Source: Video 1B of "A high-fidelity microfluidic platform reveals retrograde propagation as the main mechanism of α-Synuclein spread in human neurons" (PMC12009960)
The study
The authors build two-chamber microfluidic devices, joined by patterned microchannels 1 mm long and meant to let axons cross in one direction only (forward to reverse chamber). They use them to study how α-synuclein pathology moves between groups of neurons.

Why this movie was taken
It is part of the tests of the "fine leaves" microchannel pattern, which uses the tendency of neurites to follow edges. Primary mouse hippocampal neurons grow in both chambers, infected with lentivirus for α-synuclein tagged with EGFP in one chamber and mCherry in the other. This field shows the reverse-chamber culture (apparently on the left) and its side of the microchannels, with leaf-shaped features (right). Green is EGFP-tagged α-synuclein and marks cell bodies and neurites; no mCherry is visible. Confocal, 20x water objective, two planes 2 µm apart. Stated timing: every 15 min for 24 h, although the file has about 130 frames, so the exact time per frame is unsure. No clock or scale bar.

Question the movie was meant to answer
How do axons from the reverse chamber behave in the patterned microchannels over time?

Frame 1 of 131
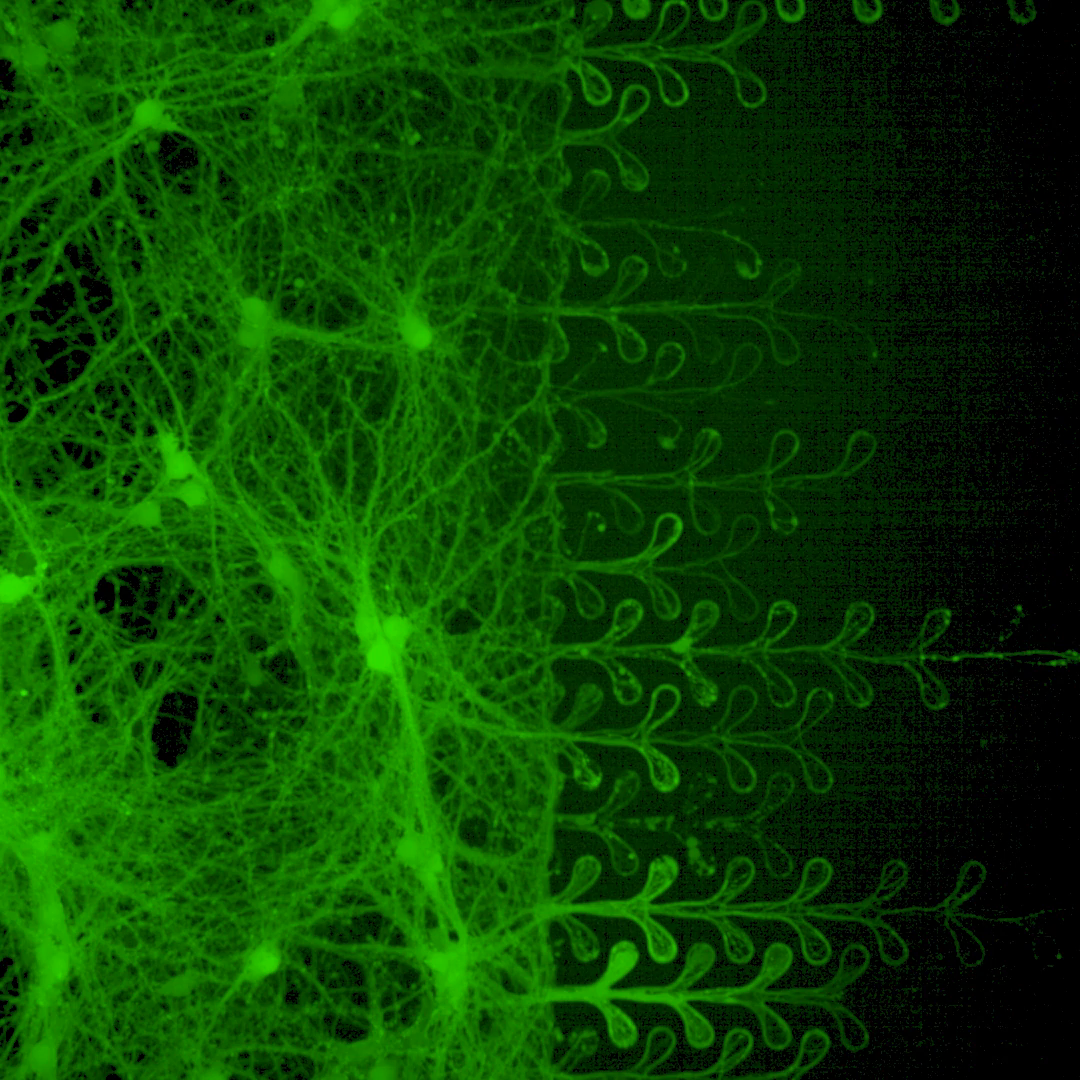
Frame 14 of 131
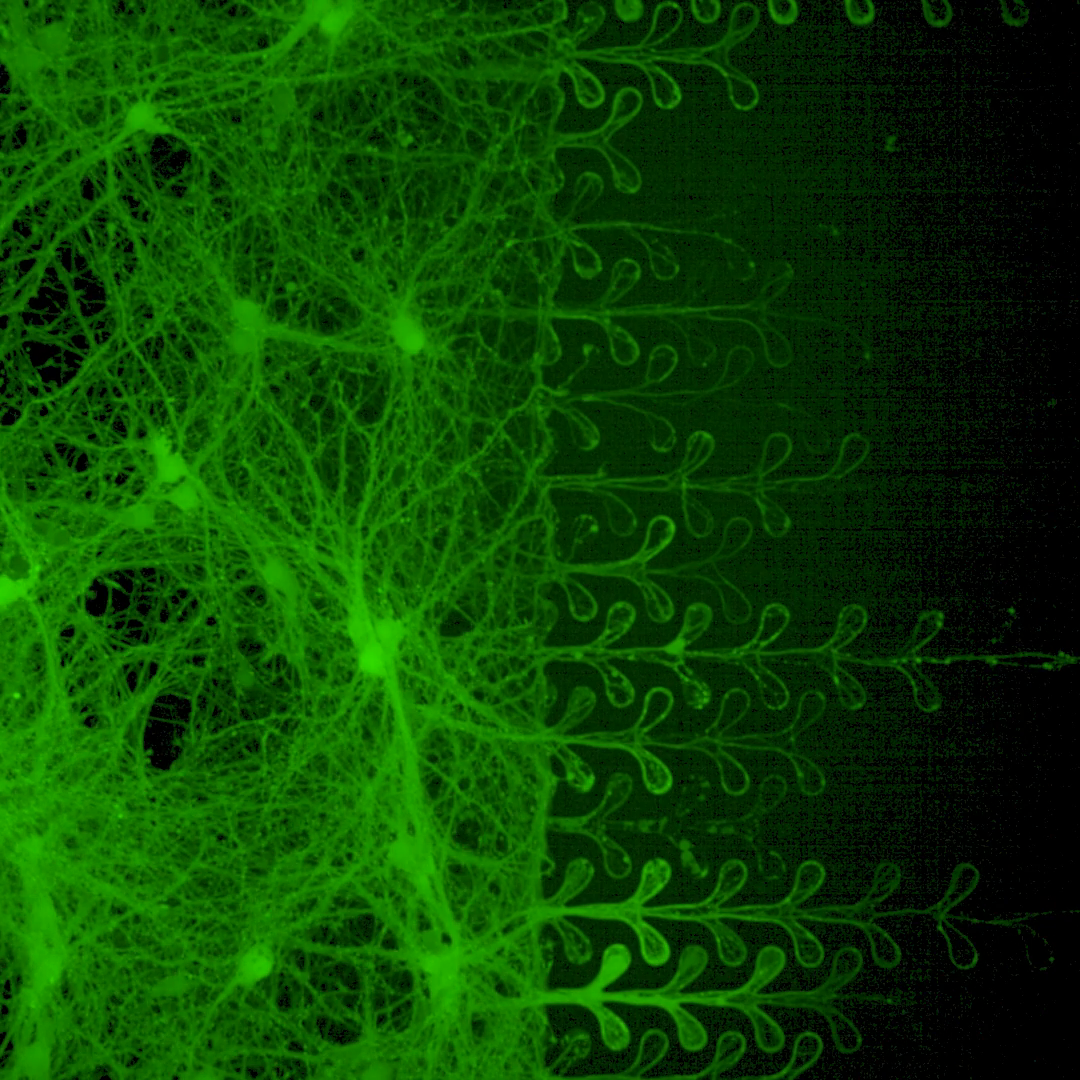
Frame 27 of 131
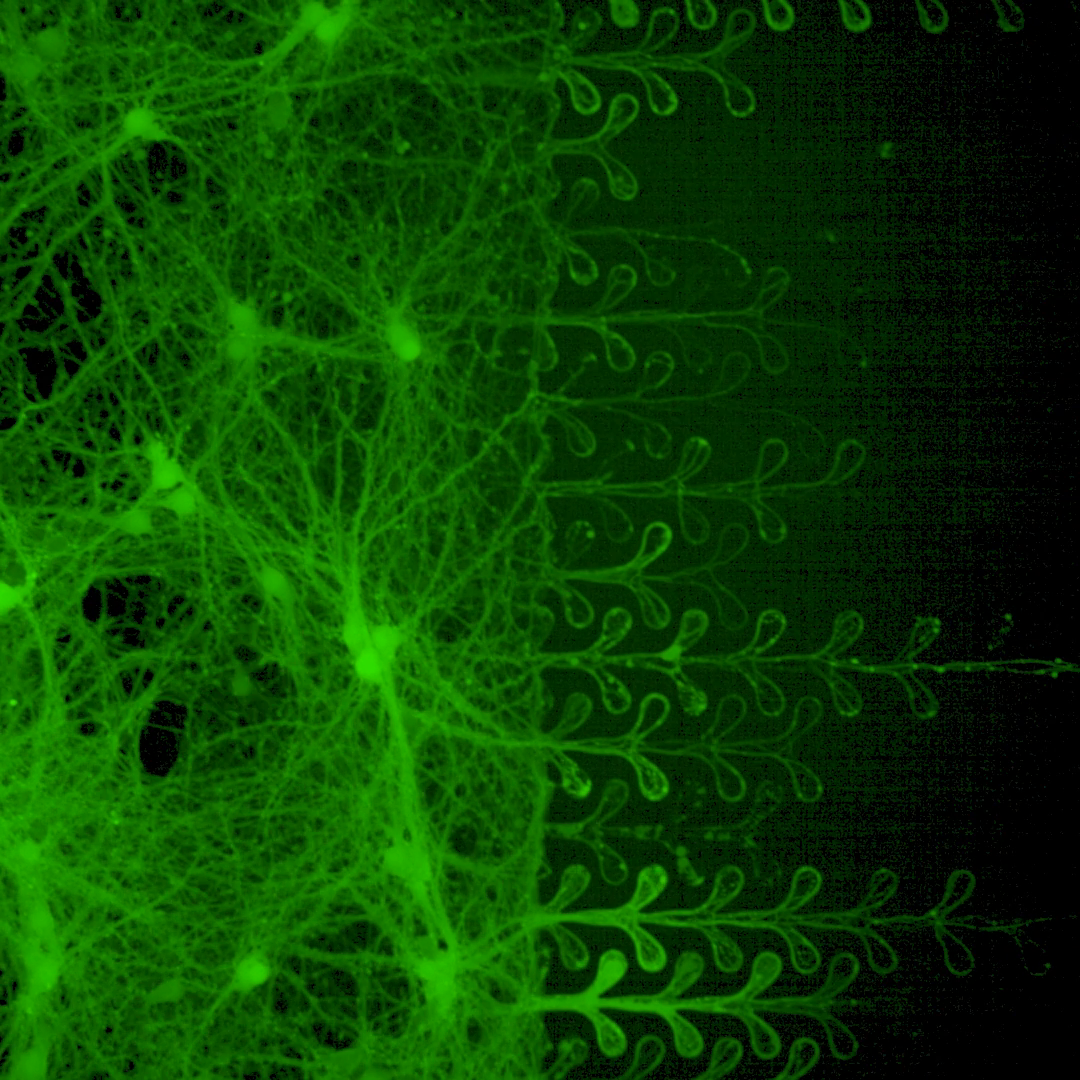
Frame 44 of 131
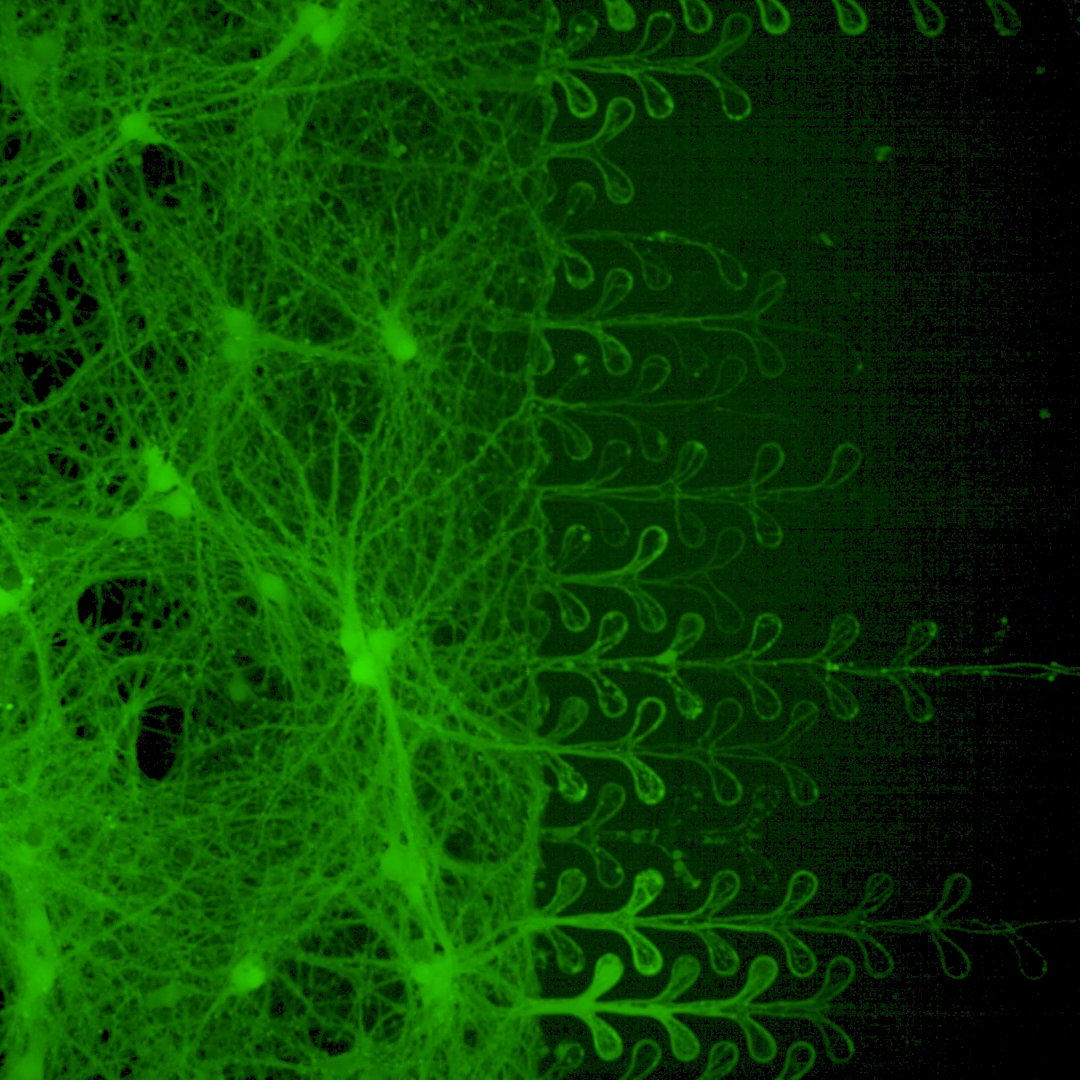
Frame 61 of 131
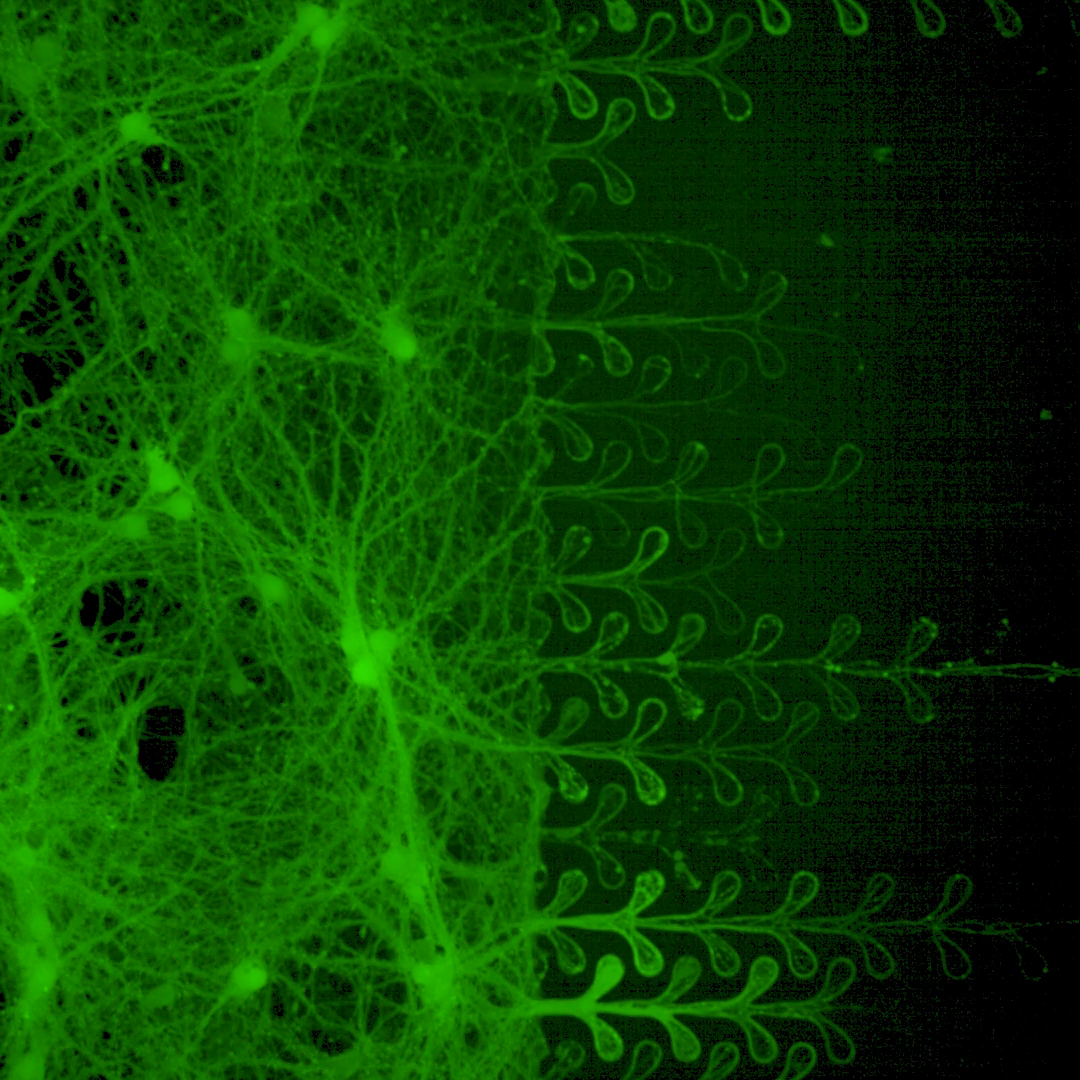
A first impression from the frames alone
Bright bodies round a leaf and run back along the stem to the chamber side. Frames: a compact bright body comes off a lower leaf by about frame 4 and runs back along the stem by about frame 10. A second rounds the leaf over about frames 29-41 and reaches the channel entrance by about frame 51. The shaft faded after the first passage but stayed lining both leaf walls after the second. Established: growth cones adhere to edges, and axon stiffness resists sharp bends. Inference: the second case looks like a full axonal U-turn that carries the axon home, not just trapping. The near-shaftless first body could instead be the end of a retracting axon, a growth-cone-like wave, a detached axon fragment, or EGFP debris carried by an unlabelled migrating cell. The two events may therefore have different causes.

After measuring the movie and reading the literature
Axons round dead-end leaves and turn back
In one channel of this device two axon tips in turn followed the wall of the same dead-end pocket and ran back to the mouth of the chamber they came from; the paper's own figure already points at the second, and only the first left the pocket nearly empty behind it.

What cannot be settled comes first. One green channel cannot say which axon a body belongs to, whether it is a growth cone or a cell, or what force moves it. Sparse labelling, an actin reporter and a glial stain are all missing.

The microchannels carry leaf-shaped pockets meant to catch axons growing the wrong way. The reader saw two bright bodies pass round one leaf and return along the stem. Both are real. After drift correction, the first leaves the leaf neck in frame 4 and reaches the channel mouth by frames 10-11. The second appears on the outer wall at frame 27, rounds the tip by about frame 37 and reaches the mouth by frames 50-53.

The second is best read as a growth cone making a U-turn. The inner wall is empty before it comes (10±8 units) and carries a shaft to the end of the movie (132±14). That argues against a wave on an existing shaft and against retraction. It is not shown to re-enter the culture: it is lost at the mouth, and its strand on the proximal stem fades by frames 68-74.

The first ends differently. Its strand leaves the wall at frame 5, the inner wall falls from 193 to 52±7 and then 24±9, and the tail end recedes while the front advances. A turned axon whose trailing arm leaves the leaf fits. So does a detached piece, since the older stem strand does not drop, or a carried fragment.

Of 4 turns followed, 2 reached the mouth, 1 stopped on the stem and 1 was not followed further. Only 1 of 4 emptied its leaf; 2 kept the loop and 1 was unclear. The upper-leaf turn counts against a simple story: its tip halts on the stem in frames 110-118, and a body then runs back round the labelled loop in frames 118-130. Change maps found no second clear emptied leaf, though drift spoils one of them. No other movie shows a followed return; Video 1A shows only loops closing.

The source paper has the main point. Fig. 1E bottom is this field rotated and recoloured, and its first two arrows mark the second body; the text says axons double back to the originating chamber. Supplementary Figs 2-4 add no time course of a turn. PMC5688062 earlier reported turns of up to 180 degrees in channel traps, and PMC5478281 loop collapse in open culture. What is left is one emptied leaf, cause unknown.

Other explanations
Detached axon piece with its own growth cone (event 1, about 28%). For: front and tail both travel and the older stem strand is not lost. Against: strand counting from stem intensity is weak, since event 2's strand faded too.

Migrating cell or carried EGFP debris (event 1, about 15%). For: finite tail, fast steps. Against: thin continuous tail and tight wall following. No glial marker.

Growth-cone-like wave, or a second tip, on an existing shaft (event 1 about 12%; event 2 about 5%). For: in this same channel a body does travel along an already labelled loop, backwards round the upper leaf in frames 118-130, so such movement exists here. Against for event 2: its return wall was empty ahead of it.

Simple retraction (event 2 under 5%). Against: shaft is added behind the body. In event 1 the tail recedes, but the front advances.

Drift, focus or splice: rejected for the body movements by registration and stable neighbouring leaves.

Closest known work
Nearest: PMC12009960 (source, opened): same movie, event 2 reported as doubling back. What is left is event 1 emptying its leaf, one case.

PMC5688062 (opened): hippocampal neurites in asymmetric microchannel traps do not always stop or retract but keep growing and turn by up to 180 degrees, with videos. Same behaviour, other trap shapes; the passages read do not describe a shaft leaving the trap after the turn.

PMC5478281 (opened): axon shafts zipper, straighten under tension, and loops collapse. Differs: olfactory axon network in open culture, no leaf trap.

PMC11497309 (opened): axons in microchannels follow edges and avoid sharp turns (abstract); no U-turn passage found.

PMC4805541 and PMC5372798 (not opened, abstracts): actin waves in hippocampal neurons running from soma to tip; the bodies in events 1 and 2 run toward the chamber.

A search for self-moving detached growth cones gave no direct match.

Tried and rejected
Automatic ridge tracking of event 2 jumped to static leaf-neck signal in frames 43-48; difference images used instead.
Counting strands on the stem by intensity, to tell a withdrawn hairpin from a detached piece, was inconclusive: noise 11-26 units, and event 2's strand decays too.
Looking for a second emptied leaf: before/after change maps over the field show event 1's leaf as a loss (positive control) but no second clear one; the 20-30 to 45-55 map is spoiled by residual drift, so this is not a full test.
The upper-leaf turn, first taken as a plain repeat, stops on the stem and keeps its loop, and a body then runs back round that loop the other way.
Searches for emptied traps or self-moving growth cones gave no match.

